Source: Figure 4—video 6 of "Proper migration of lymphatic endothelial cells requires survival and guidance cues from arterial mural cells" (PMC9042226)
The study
The authors film living zebrafish embryos to ask which cells and signals influence the migration of lymphatic endothelial cells (LECs) in the trunk. They block chemokine receptor Cxcr4 with the drug AMD3100 or interfere with growth factor signalling.

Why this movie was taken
It is the untreated control (E3 embryo medium, no drug) for the AMD3100 experiment, in which medium was changed at 51 hours post fertilization. It is the wide trunk view; a zoomed-in version is a separate file. The embryo is Tg(fli1a:lifeact-EGFP);Tg(kdrl:mCherry): lifeact-EGFP marks filamentous actin in endothelial cells, including LECs; kdrl:mCherry marks blood vessels, not lymphatics. The display is inverted (light background); black/grey is probably lifeact-EGFP and magenta kdrl:mCherry, but the caption does not state the colours. Single panel, confocal stack images. The printed clock runs from 00:00:00 to 13:02:30, read as hours:minutes:seconds. Scale bar 100 µm. The exact age at the first frame is not stated.

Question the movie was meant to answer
Without drug, how do endothelial cells in the trunk behave over this period, including any change in position and the protrusions they form?

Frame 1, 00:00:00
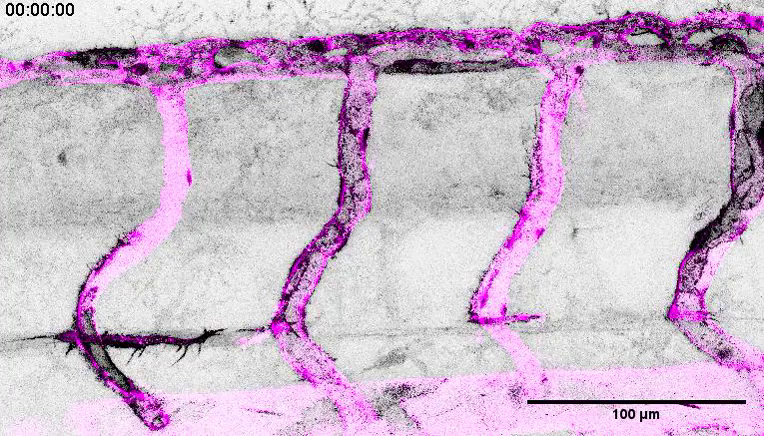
This is the trunk vasculature of a zebrafish embryo, probably just after two days of development. Intersegmental vessels (ISVs) climb between the somites from the axial vessels below, the upper one probably the dorsal aorta, to the dorsal longitudinal anastomotic vessel. In zebrafish, lymphatic precursors sprout from the cardinal vein, pause along the horizontal myoseptum as parachordal LECs, then migrate dorsally or ventrally to build the trunk lymphatics [PMC10900589], guided by ISVs that stay arterial [PMC6737902]. Other work shows that Cxcl12 chemokines from the myoseptum and arteries guide them through Cxcr4, which AMD3100 blocks. This untreated embryo gives the baseline.

An actin-rich cell or small group, probably LECs, lies along the myoseptum where it crosses one ISV, sending a branched tip toward the next ISV and several filopodia ventrally. From that crossing a thin lifeact-EGFP-rich edge with short bristles also runs up one wall of the same ISV to about mid-height, so endothelium, lymphatic or blood, may already be spreading dorsally there. The myoseptal cell carries some kdrl:mCherry, perhaps inherited from its venous origin, so identity rests mainly on position and shape. Neighbouring ISVs bear only short mCherry-positive spurs at this level, and no continuous strand bridges the segments. Lifeact-EGFP varies greatly between ISVs, probably from mosaic expression, so weakly labelled cells could be missed.

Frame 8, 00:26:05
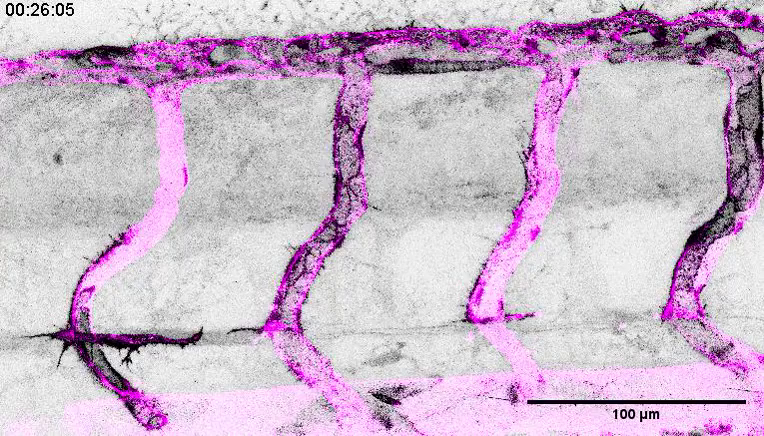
The parachordal cells are exploring rather than advancing: their protrusions turn over within half an hour while the cell bodies hardly shift. The strongly labelled presumed LEC has pulled its leading tip back from the next ISV by several micrometres, and the forked end is now a single upturned hook. The ventral filopodia near that tip have gone, while branched ones now extend ventrally closer to the ISV and a spike points down on its far side. Lifeact-EGFP shows actin being redistributed along the cell, probably as filopodia that fail to stabilise are withdrawn and others sample the tissue for guidance cues.

The neighbouring ISV now bears a more distinct actin-rich process along the myoseptum, pointing toward this cell, but a gap remains. The next ISV along extends longer filopodia from its dorsal half, so blood endothelium is also active. ISV layout is unchanged, and no LEC has clearly left the myoseptum.

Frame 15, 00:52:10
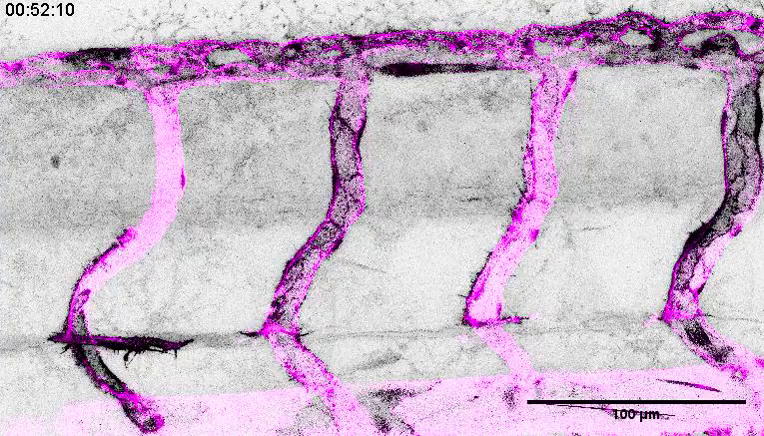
The presumed LEC is still not advancing; it has drawn in its protrusions at both ends and become more compact. Its trailing process beyond the ISV has shortened by roughly 10 µm and the downward spike there has gone, while the hooked leading tip has become a straighter taper a few micrometres further back. The ventral side remains active: the branched filopodium is shorter, and a new spike points ventrally closer to the tip. Strong lifeact-EGFP along the thickened cell fits actomyosin contraction after protrusions failed to hold, though this is a guess.

The neighbouring ISV's process has also shortened, roughly doubling the gap to about 20 µm, so the two are not connecting yet. That ISV now has a short spur on its other side along the myoseptum, suggesting sampling in both directions. Filopodia on the next ISV are shorter too. Each cell stays anchored at its ISV crossing, so this remains protrusion turnover without migration.

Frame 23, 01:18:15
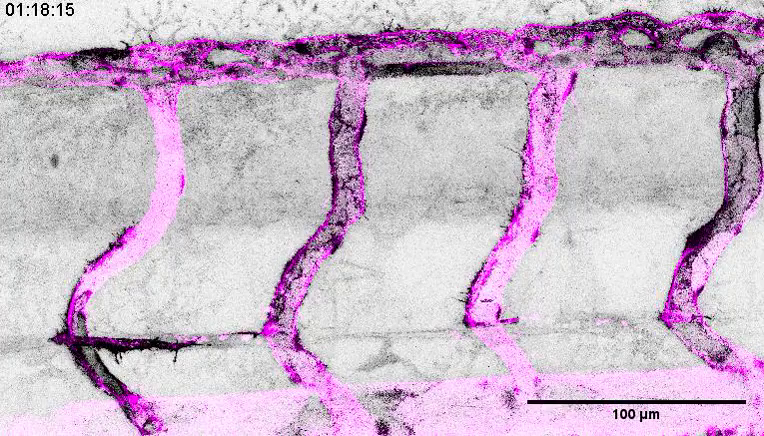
The presumed LEC and the neighbouring ISV's process have reached toward each other along the myoseptum and nearly closed the gap, but contact is not shown. The LEC has extended a fine actin-rich tip by up to about 9 µm, and the ISV's process has lengthened by roughly 5 µm, so a gap of about 20 µm has narrowed to under 10 µm. Both sides therefore contributed, the LEC at least as much. Patches of kdrl:mCherry with little lifeact-EGFP lie beside the LEC's front and in the remaining gap. They are separate rather than a continuous strand, so they could be fragments or a passing labelled cell as well as a bridge. Less than 0.5 µm per minute at each end is enough, which is plausible for thin protrusions rather than a moving cell body.

The LEC's base stays anchored at its ISV crossing, with a ventral spike persisting near its former tip. The neighbouring ISV's spur on the opposite side has mostly gone, so its probing now favours the side facing the LEC. Similar faint mCherry fragments have appeared along the myoseptum between the next two ISVs, possibly a weakly labelled process or cell debris. Whether the two protrusions will meet remains open, since earlier ones here retracted.

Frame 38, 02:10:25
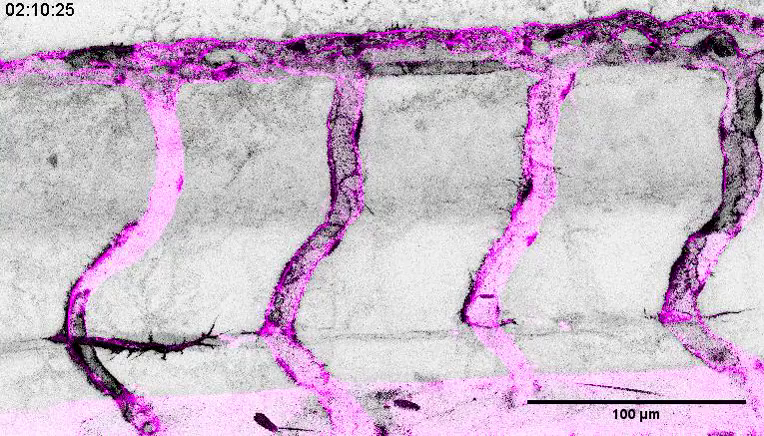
The presumed LEC has kept extending slowly along the myoseptum, while its near-contact with the neighbouring ISV's process has not consolidated. By the midpoint, the ISV's actin-rich process had shortened, leaving a kdrl:mCherry patch just ahead of the LEC. The LEC's front has gained only about 3–5 µm over the whole interval and ends in a fan of branched filopodia, some reaching dorsally. Its base still sits at the ISV crossing, so the cell is stretching rather than migrating. Several ventral filopodia persist, and strong lifeact-EGFP along the front fits renewed actin assembly, probably in response to a local guidance cue. A fine strand still reaches from the ISV toward the tip, so contact remains possible but unproven.

Blood endothelium is probing too: the farthest ISV now sends filopodia both ways along the myoseptum, and the ISV before it has a new actin-rich patch with filopodia midway up. The mCherry fragments between those two vessels have dwindled to a spot, which favours debris over a growing process.

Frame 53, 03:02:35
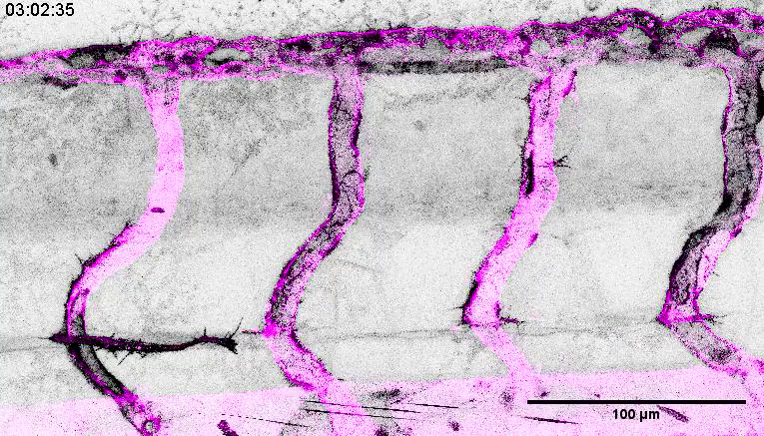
The presumed LEC is now extending steadily along the myoseptum. Its dense front gained roughly 10–13 µm over 52 minutes, about 0.2 µm per minute and somewhat more in the second half, without the retraction seen earlier. The front first tapered into a long filopodium among ventral ones, then filled the same stretch as a blunt, actin-rich end with filopodia reaching dorsally and toward the neighbouring ISV, while most ventral filopodia behind it disappeared. This fits protrusion becoming concentrated at one leading edge, probably under a local guidance cue. The base and its short trailing process remain at the ISV crossing, so the cell is still elongating rather than relocating.

The neighbouring ISV keeps only a short process, and most of the mCherry-dotted material between has gone. No stable bridge formed, and the LEC's own advance has narrowed the gap to a few micrometres.

Other endothelium is also active: the LEC's ISV bears new spikes above the myoseptum. On the third ISV the actin-rich patch has lengthened about 10 µm dorsally, and the midway filopodia have become a branched cluster opposite it. The mCherry spot beyond that vessel has vanished, consistent with debris.

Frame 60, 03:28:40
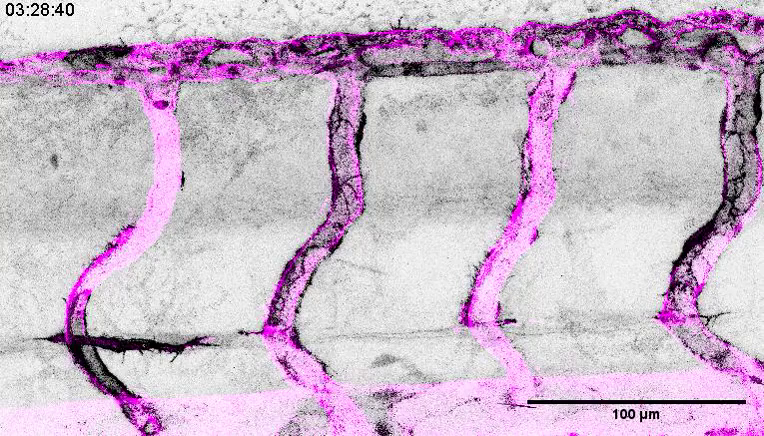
Nothing new can be said about actin in the presumed LEC at this time. The lifeact-EGFP image is an exact repeat of the one at 01:44:20, background noise included, and only kdrl:mCherry is new. The shorter, forked myoseptal front, the small actin-rich tip on the neighbouring ISV's process and the loss of the third ISV's midway patch and filopodial cluster all belong to that earlier time. They are therefore no evidence that the LEC has retreated, been repelled or lost adhesion, and whether it has kept or lost its position since 03:02 is unknown here. Dark features that now appear outside the vessel walls have the same cause, because the repeated image is laid over a blood-vessel image from another time.

The kdrl:mCherry signal does report on blood vessels: all the ISVs keep their course and their connection to the anastomotic vessel, with no new branch or loss of a wall in 26 minutes. Faint kdrl:mCherry still runs along the myoseptum from the LEC's ISV crossing, so that cell or group has probably remained there, but this weak signal cannot locate its actin-rich tip.

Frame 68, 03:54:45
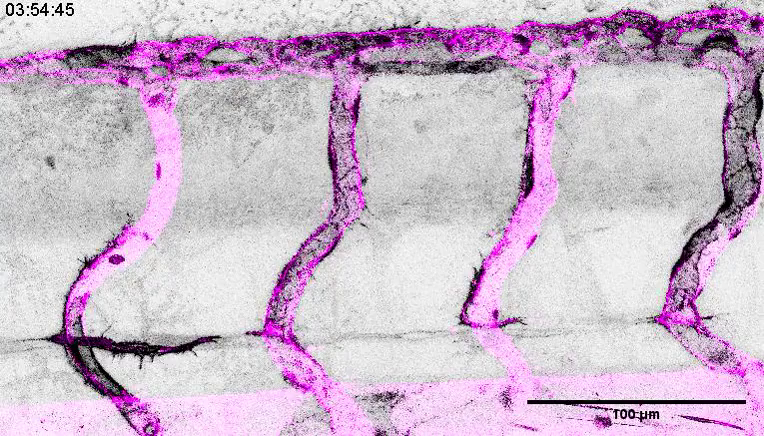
The presumed LEC has drawn back along the myoseptum. Compared with 03:02, the last time with its own lifeact-EGFP image, its front is about 9 µm shorter. The blunt, fan-like end has become one slightly upturned taper, while more numerous, partly branched spikes line the ventral side behind it. Actin-based probing has therefore shifted from tip to flank during a net retreat, and the base is still at the ISV crossing. Adhesions at the front may have failed against actomyosin tension, but the timing within these 52 minutes is unknown. Ventral probing has recurred through most of the movie, perhaps reflecting a ventral cue, but no spike has yet become a leading edge.

The neighbouring ISV's process is little changed, so the gap has widened from a few micrometres to over 10 µm mainly because the LEC withdrew. On the LEC's own ISV, a tuft of filopodia now caps the actin-rich edge at mid-height. On the third ISV, the dense actin-rich patch has held its place while the branched cluster opposite it has gone. Lower down, the wall just above the myoseptum has become more actin-rich and its spur has lengthened and branched. The strip on the ISV before it has thinned, probably through local actin remodelling.

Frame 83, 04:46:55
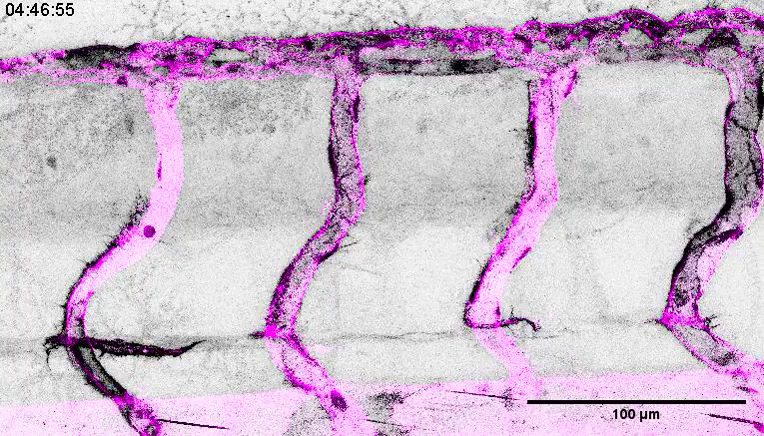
The presumed LEC is still shortening along the myoseptum, and its protrusive activity has shifted to its trailing end. The leading tip withdrew about 4 µm in the first half and only a couple more in the second; the ventral spikes outlasted most of that withdrawal and mostly disappeared afterwards, leaving a smooth taper. The trailing process then sprouted a branched, downward-hooking protrusion beyond the ISV. This suggests weak or changing polarity, while the base stays anchored. The gap to the neighbouring process is now about 20 µm.

Actin-rich endothelium is advancing dorsally along two ISVs. On the LEC's own ISV, a bristly strip along one wall has extended roughly 15 µm upward past mid-height. On the third ISV, the dense patch has moved as a whole, both its ends rising about 15–20 µm, so a cell moving along the vessel wall now looks likelier than local actin remodelling. Whether either is an LEC or blood endothelium is unresolved. The third ISV's myoseptal spur also lengthened several micrometres and became a single curled process.

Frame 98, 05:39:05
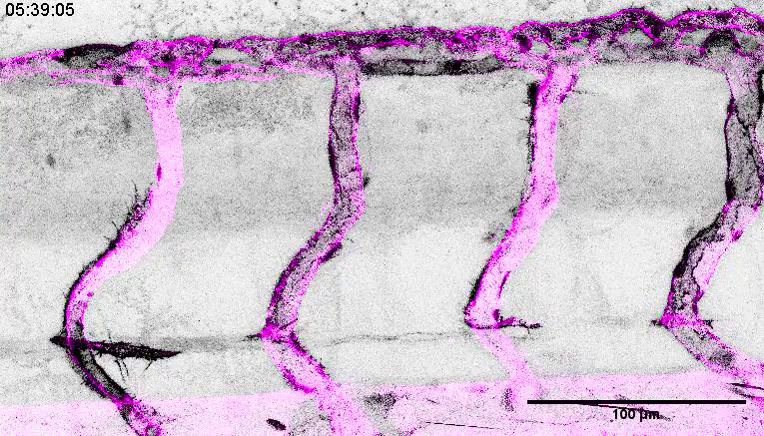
The presumed LEC is shortening again after briefly stalling. In the first half its tip held position and became blunt and forked while the trailing end's branched hook disappeared; the front then withdrew about 10 µm, widening the gap to the neighbouring process to roughly 30 µm. Long ventral filopodia have re-formed behind the front, so ventral probing continues, but the base remains anchored at the ISV crossing. The trailing-end shift in activity was therefore short-lived.

On the third ISV, the densest part of the actin-rich patch has moved another 15 µm or so dorsally, nearing the anastomotic vessel and trailing a thin strip. This strengthens the case for a cell travelling along the wall, though its identity is unresolved. The strip on the LEC's ISV gained only about 5 µm but grew longer filopodia.

In the farthest ISV, a dark oblique band seen only at the start of the interval was gone by the midpoint, so it was more likely a labelled blood cell in the lumen than part of the wall. Later, mCherry-positive, lifeact-poor wall appeared between two lifeact-labelled domains, where blood endothelial cells are probably rearranging their borders.

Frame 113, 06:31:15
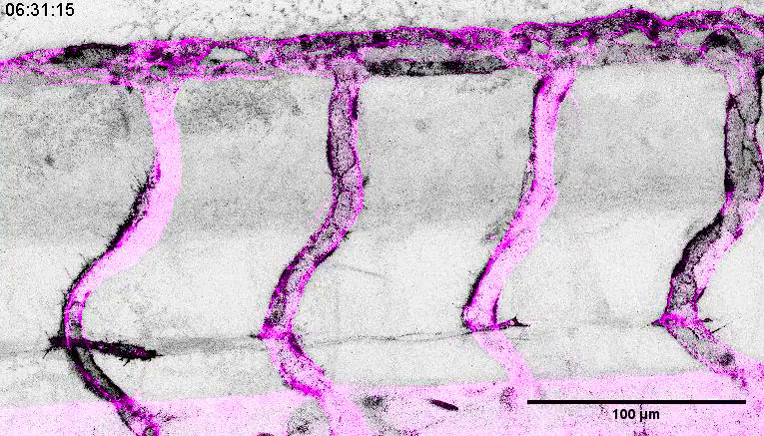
The presumed LEC is still drawing back toward its ISV. Its front withdrew about 10 µm in the first half and then held, and the long ventral filopodia were lost with it, leaving a compact, actin-rich body. Short spikes later returned behind the tip and spread around the trailing end. The gap to the neighbouring process is now roughly 40 µm. With the base still anchored, this suggests shortening with weak polarity rather than migration, though a cell preparing to change direction is possible.

On the LEC's ISV, the bristly endothelial strip has advanced another 10 µm or so dorsally and become more continuous. On the third ISV, the dense patch stopped just below the anastomotic vessel, and a filopodium-like process of about 12 µm appeared on the opposite wall and then vanished. The patch then thinned, so the cell may have spread or joined the anastomotic vessel, but local actin remodelling is again plausible. That vessel's myoseptal spur lengthened, then retracted to a short fork.

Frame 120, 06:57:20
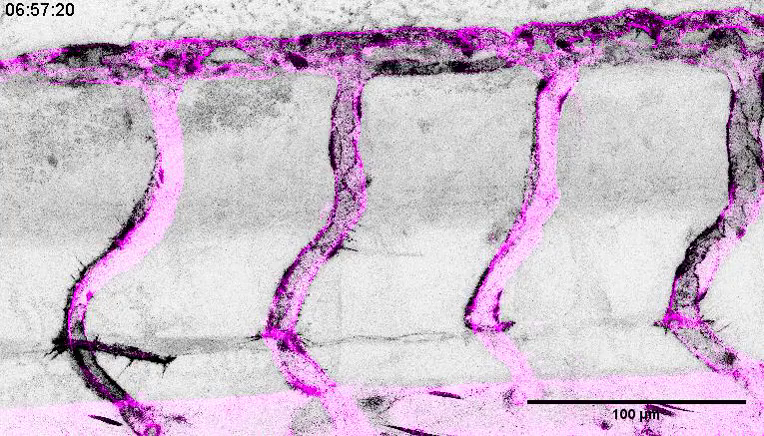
The presumed LEC has reversed its long shortening and is extending along the myoseptum again. Its front advanced roughly 8 µm in 26 minutes, angled slightly ventrally, and narrowed the gap to the neighbouring ISV's process to about 35 µm. The compact body has become a slender shaft with several new ventral spikes, so actin is probably being redistributed from a contracted cell into a lengthening one. The trailing end still bristles beyond the ISV, now with a ventral spike, and the base has not moved, so this is another protrusion cycle rather than departure.

On the LEC's ISV, the upper part of the endothelial strip has lost its bristles and become a thin edge reaching several micrometres higher. On the third ISV, lifeact-EGFP has condensed again just below the anastomotic vessel, which weakens the earlier suggestion that the patch had merged with that vessel. Its myoseptal spur shortened by about 6 µm, while the second ISV sprouted short filopodia midway up.

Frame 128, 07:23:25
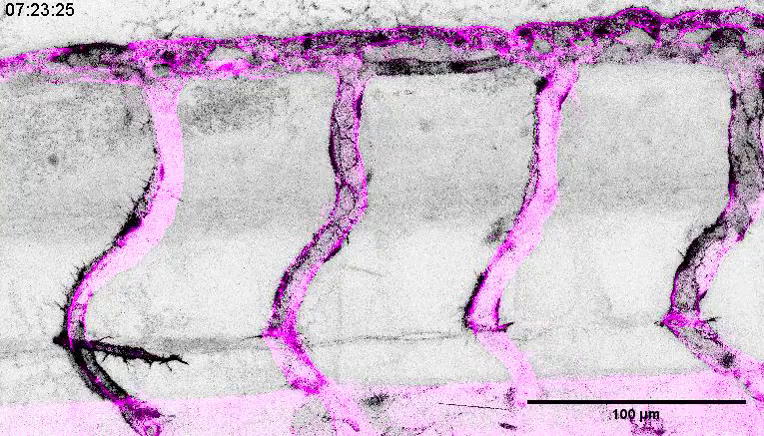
The presumed LEC keeps extending along the myoseptum. Its tip gained another 6 µm or so, close to the previous rate, and now carries a cluster of branched filopodia, while its trailing end has lost most of its bristles. Actin-based probing has thus swung back toward the front, but the base is still at the ISV crossing. Earlier advances of this length reversed, so this is not yet migration.

On the LEC's ISV, the endothelial strip is also climbing. Its densest lifeact-EGFP region, still well below a stationary kdrl:mCherry spot in the vessel wall, has broadened and moved about 5 µm dorsally. Far ahead of it, a thin front ending in a branched filopodial cluster now reaches within about 15 µm of the anastomotic vessel. Long filopodia line the upper strip again, so the bristle loss in the last note was temporary. Dense region and front shifting together favours a cell crawling along the wall over local actin remodelling; whether it is an LEC or blood endothelium remains unresolved.

The second ISV's midway filopodia have largely retracted, and the third ISV's dorsal patch has held position.

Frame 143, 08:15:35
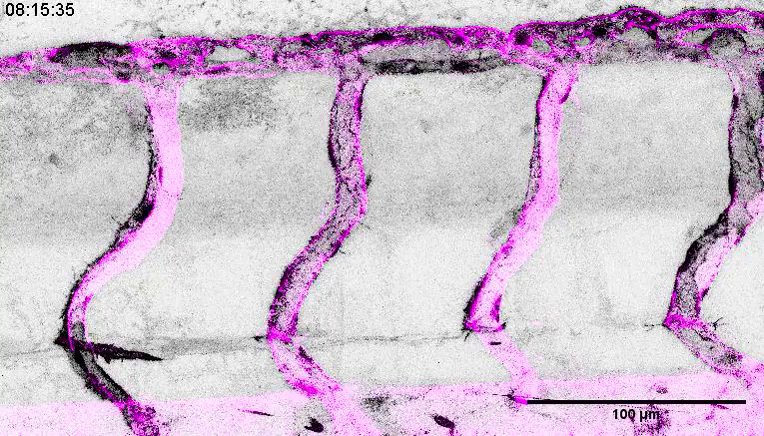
The presumed LEC has reversed again, confirming that its last extension was not migration. Its front withdrew about 5 µm in the first half and a little more in the second, leaving a short, smooth taper and reopening the gap to the neighbouring process to roughly 40 µm. The branched tip filopodia had already disappeared by the midpoint, so lost tip adhesions may have let actomyosin tension pull the front back. The base still holds at the ISV crossing.

The strip on the LEC's ISV is progressing more consistently. Its dense lifeact-EGFP region crept another 8–10 µm dorsally, similarly in both halves, while the branched front became a more continuous, smoother edge. This further supports a cell crawling along the vessel wall, although a projection cannot establish whether it is an LEC or blood endothelium.

On the third ISV, the dorsal patch has dispersed and the myoseptal spur has shortened. The patch's cell may have spread or joined the anastomotic vessel, but an earlier thinning there reversed.

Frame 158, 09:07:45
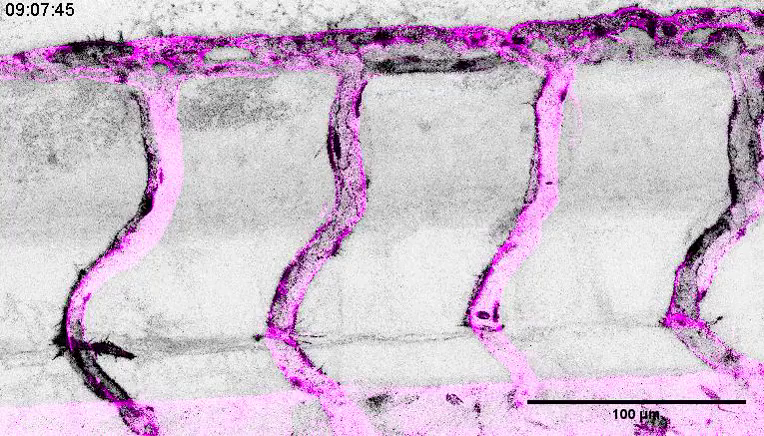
The presumed LEC is still shortening. Its front withdrew about 12 µm along the myoseptum, at a similar pace in both halves, and the smooth taper became a blunt, forked stub. Spikes now bristle around the trailing end and just above the ISV crossing, so actin-based probing has again moved rearward as the front contracts. The base has not moved, so weak polarity remains likelier than migration.

The neighbouring ISV's process extended nearly 10 µm toward the LEC by the midpoint, then retracted fully, while filopodia appeared on the opposite side. The gap is now about 55 µm, the widest so far.

On the LEC's ISV, the dense lifeact-EGFP region climbed another 4–5 µm, mostly early. The upper strip then thickened and nearly reached the anastomotic vessel, as expected for a cell whose front leads along the wall while its body follows; its identity is unresolved. A filopodial tuft on the opposite wall was transient, and the anastomotic vessel has raised new dorsal spikes.

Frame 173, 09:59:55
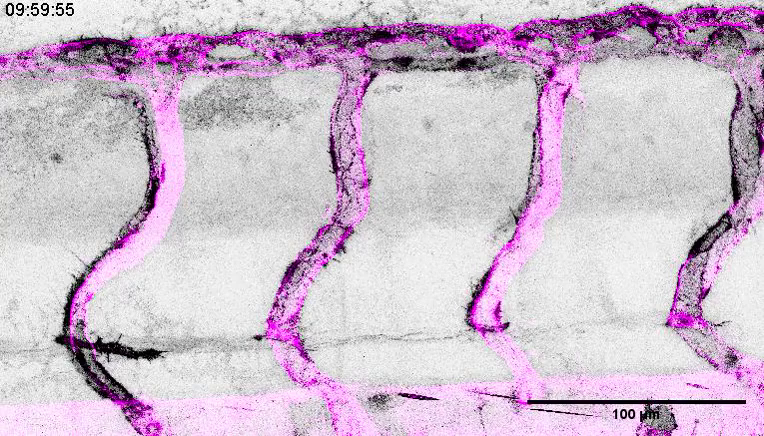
The presumed LEC has reversed again and is extending along the myoseptum. Its front gained about 7 µm in each half of the interval, narrowing the gap to the neighbouring ISV's stub to roughly 40 µm. It led with a slender, branched shaft, which then filled out into a thick, lifeact-EGFP-rich process bristling along its length. As the front grew, the trailing end lost most of its spikes, so probing has again swung forward. The base has not left the ISV crossing, and earlier gains of this size were lost.

On the LEC's ISV, the dense lifeact-EGFP region climbed another 8–10 µm, faster than in the last interval. The strip's upper end now appears to curve away from the ISV just beneath the anastomotic vessel, bearing fine filopodia. LECs are known to turn there when building the dorsal lymphatic, which makes lymphatic identity more likely but not proven. Near the top of the third ISV, a faint kdrl:mCherry-positive loop has shrunk to a short spur, probably a failed blood vessel protrusion.

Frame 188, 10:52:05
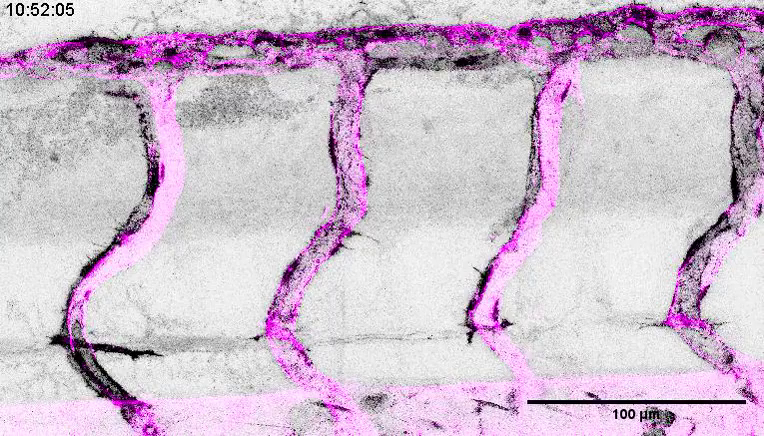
The presumed LEC's extension has stalled. Its tip gained almost nothing in the first half of the interval and ended a couple of micrometres back, while the thick, bristling process thinned into a smooth shaft. Probing along the front has collapsed without a matching retraction, and the trailing end beyond the ISV looks slightly denser, so actin may be shifting rearward again. The gap to the neighbouring ISV remains about 40 µm and the base is still anchored.

On the LEC's ISV, the dense lifeact-EGFP region climbed several micrometres more, mostly early. The strip's curved upper end has persisted beneath the anastomotic vessel as a more distinct process, strengthening the case for a real turn away from the ISV, although it has not clearly lengthened.

Blood endothelial probing is also shifting. The second ISV grew a curved filopodium of roughly 13 µm midway up, and actin on its opposite wall condensed into a spindle, possibly a cell on the wall. The third ISV lost its midway spike but gained spikes just above and on both sides of the myoseptal crossing.

